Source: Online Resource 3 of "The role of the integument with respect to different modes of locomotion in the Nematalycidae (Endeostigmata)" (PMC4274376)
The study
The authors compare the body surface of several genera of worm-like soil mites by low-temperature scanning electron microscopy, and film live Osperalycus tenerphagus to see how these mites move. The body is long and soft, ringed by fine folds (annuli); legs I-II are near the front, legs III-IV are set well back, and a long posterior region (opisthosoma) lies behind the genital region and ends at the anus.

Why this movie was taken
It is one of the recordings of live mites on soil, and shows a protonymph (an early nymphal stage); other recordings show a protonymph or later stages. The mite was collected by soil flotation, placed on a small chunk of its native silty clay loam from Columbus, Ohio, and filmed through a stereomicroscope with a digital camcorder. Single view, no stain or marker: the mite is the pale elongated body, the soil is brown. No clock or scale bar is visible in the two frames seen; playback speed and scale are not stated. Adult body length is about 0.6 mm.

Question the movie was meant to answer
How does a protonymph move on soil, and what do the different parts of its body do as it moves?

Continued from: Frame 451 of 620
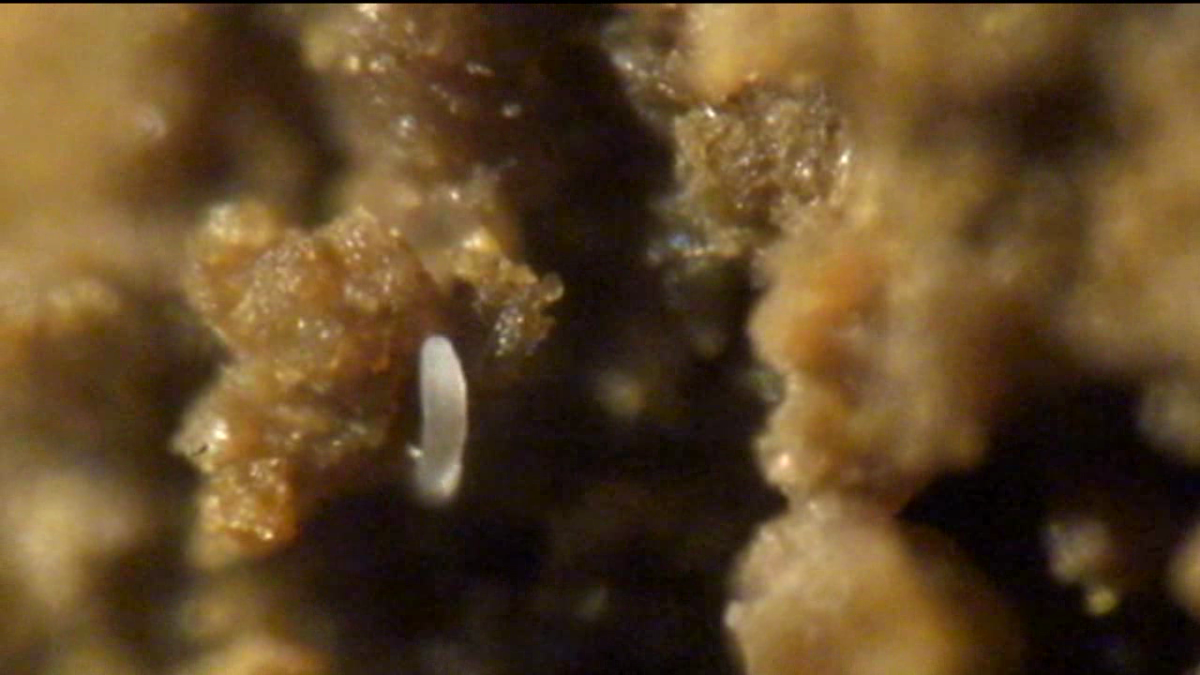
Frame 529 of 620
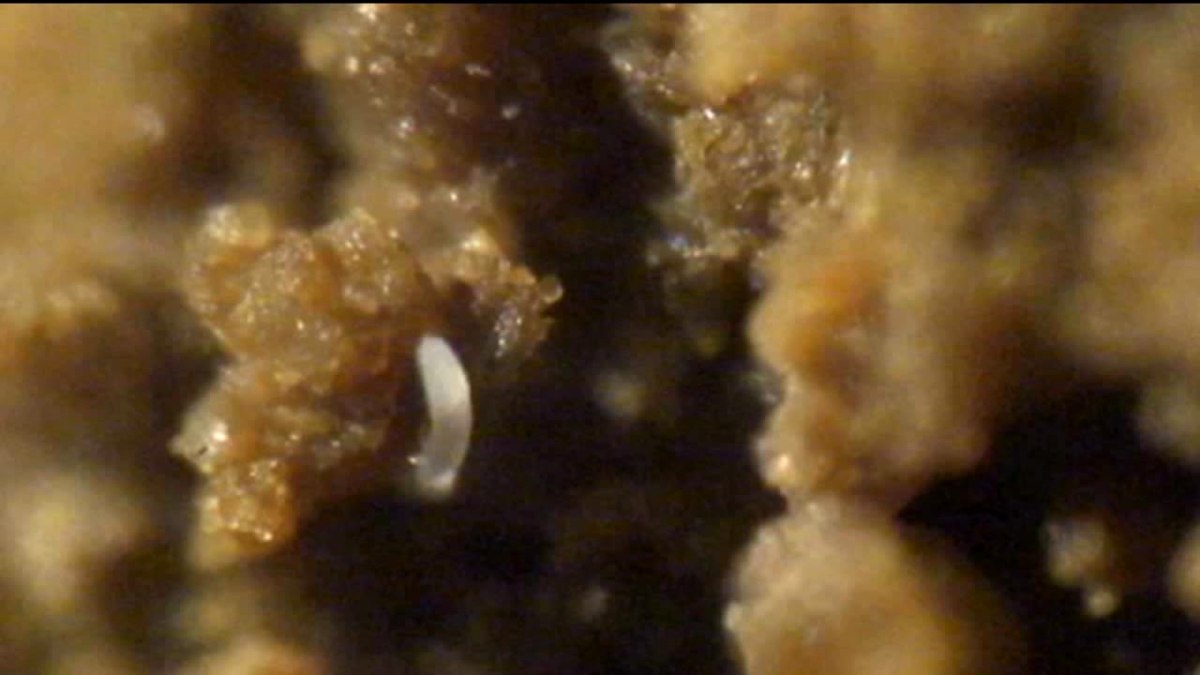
The protonymph is stepping or feeling with a leg at mid-body while its trunk gains no ground. The thin crumb-side appendage, probably leg III or IV, folds away just after the interval begins, then swings out and folds three more times, roughly every 25 frames; the last extension is still under way at the end. Each time it emerges close to the trunk, lengthens toward the crumb and holds for several frames. It returns to nearly the same place, so this is a repeated cycle rather than one lasting brace. Arachnid limbs are extended hydraulically (PMC8046687), so the fluid pressure that keeps the trunk firm may also drive these extensions. Contact with soil is not resolved, and the strokes produce no net advance here.

The head end meanwhile drifts away from the crumb wall, extends by less than a tenth of the visible length while swinging back toward it, then withdraws again. The leg is folded through most of this reach. The opisthosoma stays almost in place, so the partial re-extension is not followed by recovery of the rear, and the trunk ends in a stronger bow and slightly shorter along its visible span. Longitudinal muscles on the crumb side probably contract more strongly, while body fluid keeps the trunk firm.

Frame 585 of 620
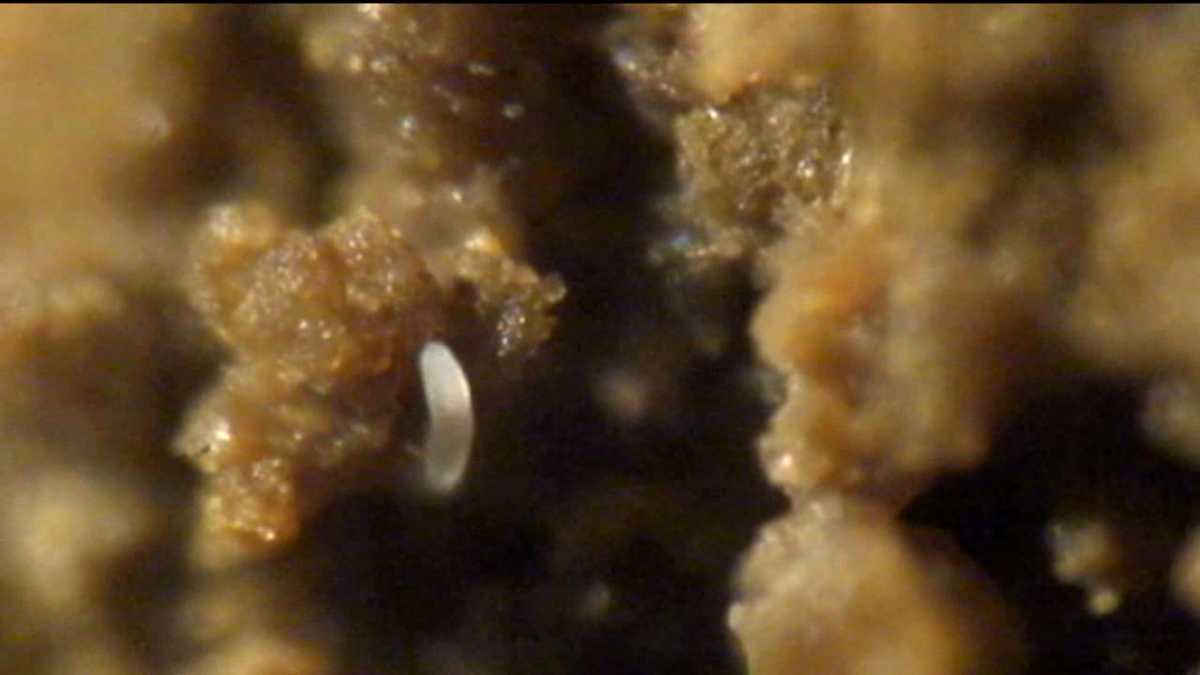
The protonymph is mostly holding position while leg III or IV keeps cycling. The thin crumb-side leg folds early in the interval, then extends and folds twice more, again about 25 frames apart, and is fading at the end. In the later strokes it stands somewhat nearer the rear than at the start, mainly because the trunk beside it has become less sharply bowed. Such regular swings fit stepping or searching for a foothold on the crumb wall better than sustained bracing, though contact is still not resolved.

The head draws back slightly and returns before the first of these strokes is complete, and the opisthosoma creeps forward by only a few percent of visible body length. The visible body ends a little shorter, with no larger reach. Longitudinal muscles probably make small contractions and otherwise hold posture against body fluid pressure; a slight tilt could also account for this much shortening. The head tip stays dim and blurred, consistent with the front lying deeper in the pore than the sharply focused rear. Neither grip nor leg-driven thrust is resolved.

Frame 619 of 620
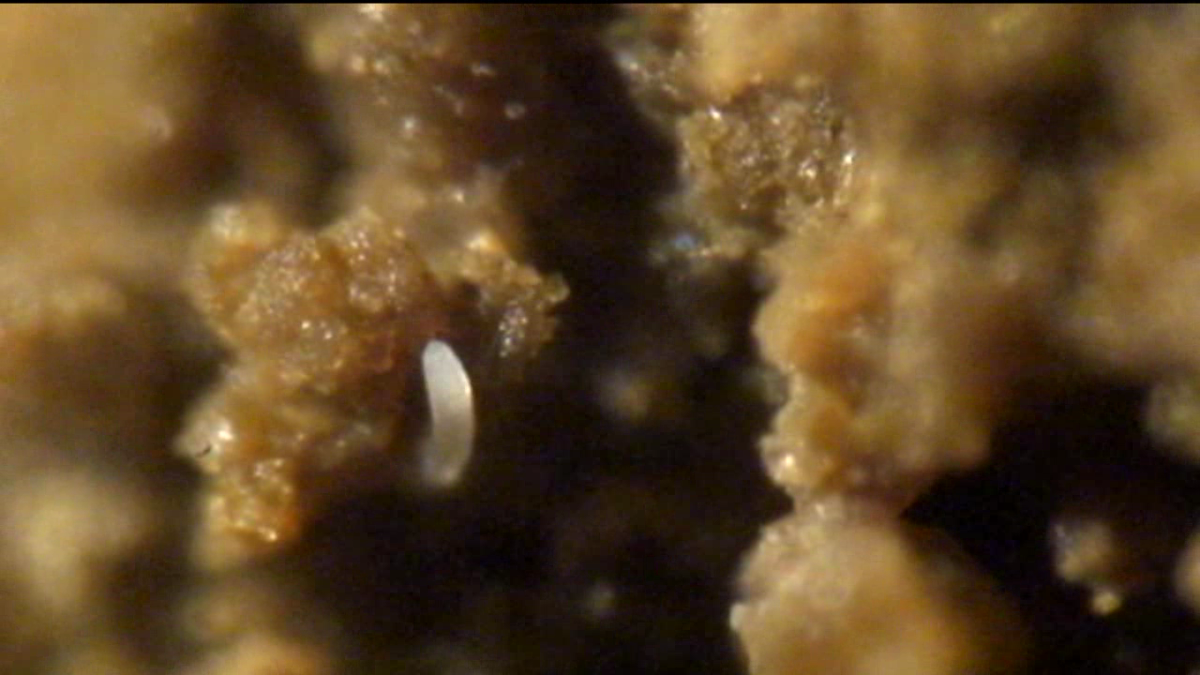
The protonymph makes one last small withdrawal of its head, then nearly holds still until the recording ends. The visible head end draws back by roughly 5% of visible body length while the opisthosoma stays in place, and the bow barely changes. Longitudinal muscles probably shorten the trunk slightly and then hold tone against body fluid pressure, although the front is dim and blurred, so a small dip into the pore would look similar. The earlier shortening and lengthening cycle also began with head withdrawal, but here neither rear recovery nor a new reach follows.

The crumb-side leg, probably III or IV, fades early and does not clearly swing out again, although more than one of its earlier cycle times passes. Its rhythm has therefore stopped or moved out of view. A pale blur remains beside the front, probably a folded leg. The mite keeps its posture without that leg in view, so this bow need not depend on it as a brace, though hidden legs could still grip.

Across the recording, the trunk bends, slides and at times shortens; legs probe at the head and cycle at mid-body; and the opisthosoma trails. Much of the lasting loss of visible length lies ahead of legs III-IV, as expected if the front has gone down into the pore. What provides grip and thrust stays unresolved.

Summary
The protonymph moves with a soft, fluid-filled trunk that bends, slides and can change length, while short legs probe and cycle. At frame 1 the probable opisthosoma rests on a soil crumb while the head reaches into a pore. By frame 79 both ends creep forward along one curve, and a waist at legs III-IV smooths out; front legs reach ahead repeatedly. The rear is then brought up behind a slower front (79-117). From about 160 to 295 the rear and mid-body advance together into the pore, including a joint glide (191-215), while the part ahead of legs III-IV loses about half its visible length, probably because it turns downward. The clearest trunk shortening and re-extension comes at 295-373, beginning with head withdrawal. After a further small shortening (373-433) the mite mainly swings and bows, while leg III or IV swings out toward the crumb about every 25 frames (445-587) without net advance. It ends nearly still after a small withdrawal (585-619).

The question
The movie answers the question partly. The protonymph creeps by sliding its trunk forward, sometimes with staggered movement of its ends. The head reaches, withdraws and steers; the trunk bends and, at 295-373, shortens by about a tenth behind the mid-body fold and re-extends; the opisthosoma trails and slides rather than holding as a lasting anchor, although another recording of a protonymph from this study is titled as showing posterior anchorage. Its near-stillness during the head's reach (295-373) suggests resistance to backward slip. Legs I-II reach ahead of the head early on, and leg III or IV shows repeated extension and folding at mid-body (117-157, 237-245, 445-587). This is compatible with stepping, but no foot contact or grip is resolved, so the source of thrust is not established. Annuli and depth are not resolved. Head identity is probable.

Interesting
1. The visible body shortens by about 40% between frames 1 and 619, yet the trunk does not widen. Legs III-IV stay at nearly the same distance from the rear tip, while the visible length ahead of them falls by more than half and the front blurs. Most of the loss from about 160 on is therefore probably a front turned down into the pore, not contraction. Confidence is high in the location of the loss, moderate in the cause. Simultaneous top and side views could measure length, width and volume.

2. The trunk behind the mid-body fold does shorten and recover once, by about a tenth (295-373), with the rear moving up and then not slipping back. This could be a real muscular and hydraulic cycle. Confidence is moderate. Tracking many cycles in transparent channels, viewed from the side, would test it and show where the body grips.

3. Leg III or IV extends six times between 445 and 587, about every 25 frames, while the trunk gains no ground, and the bow persists after the leg stops appearing (619). It may be searching for a foothold rather than bracing. Confidence is high in the repeated movement, low in its function. Higher-magnification side views and deflectable micropillars could reveal contact and force.

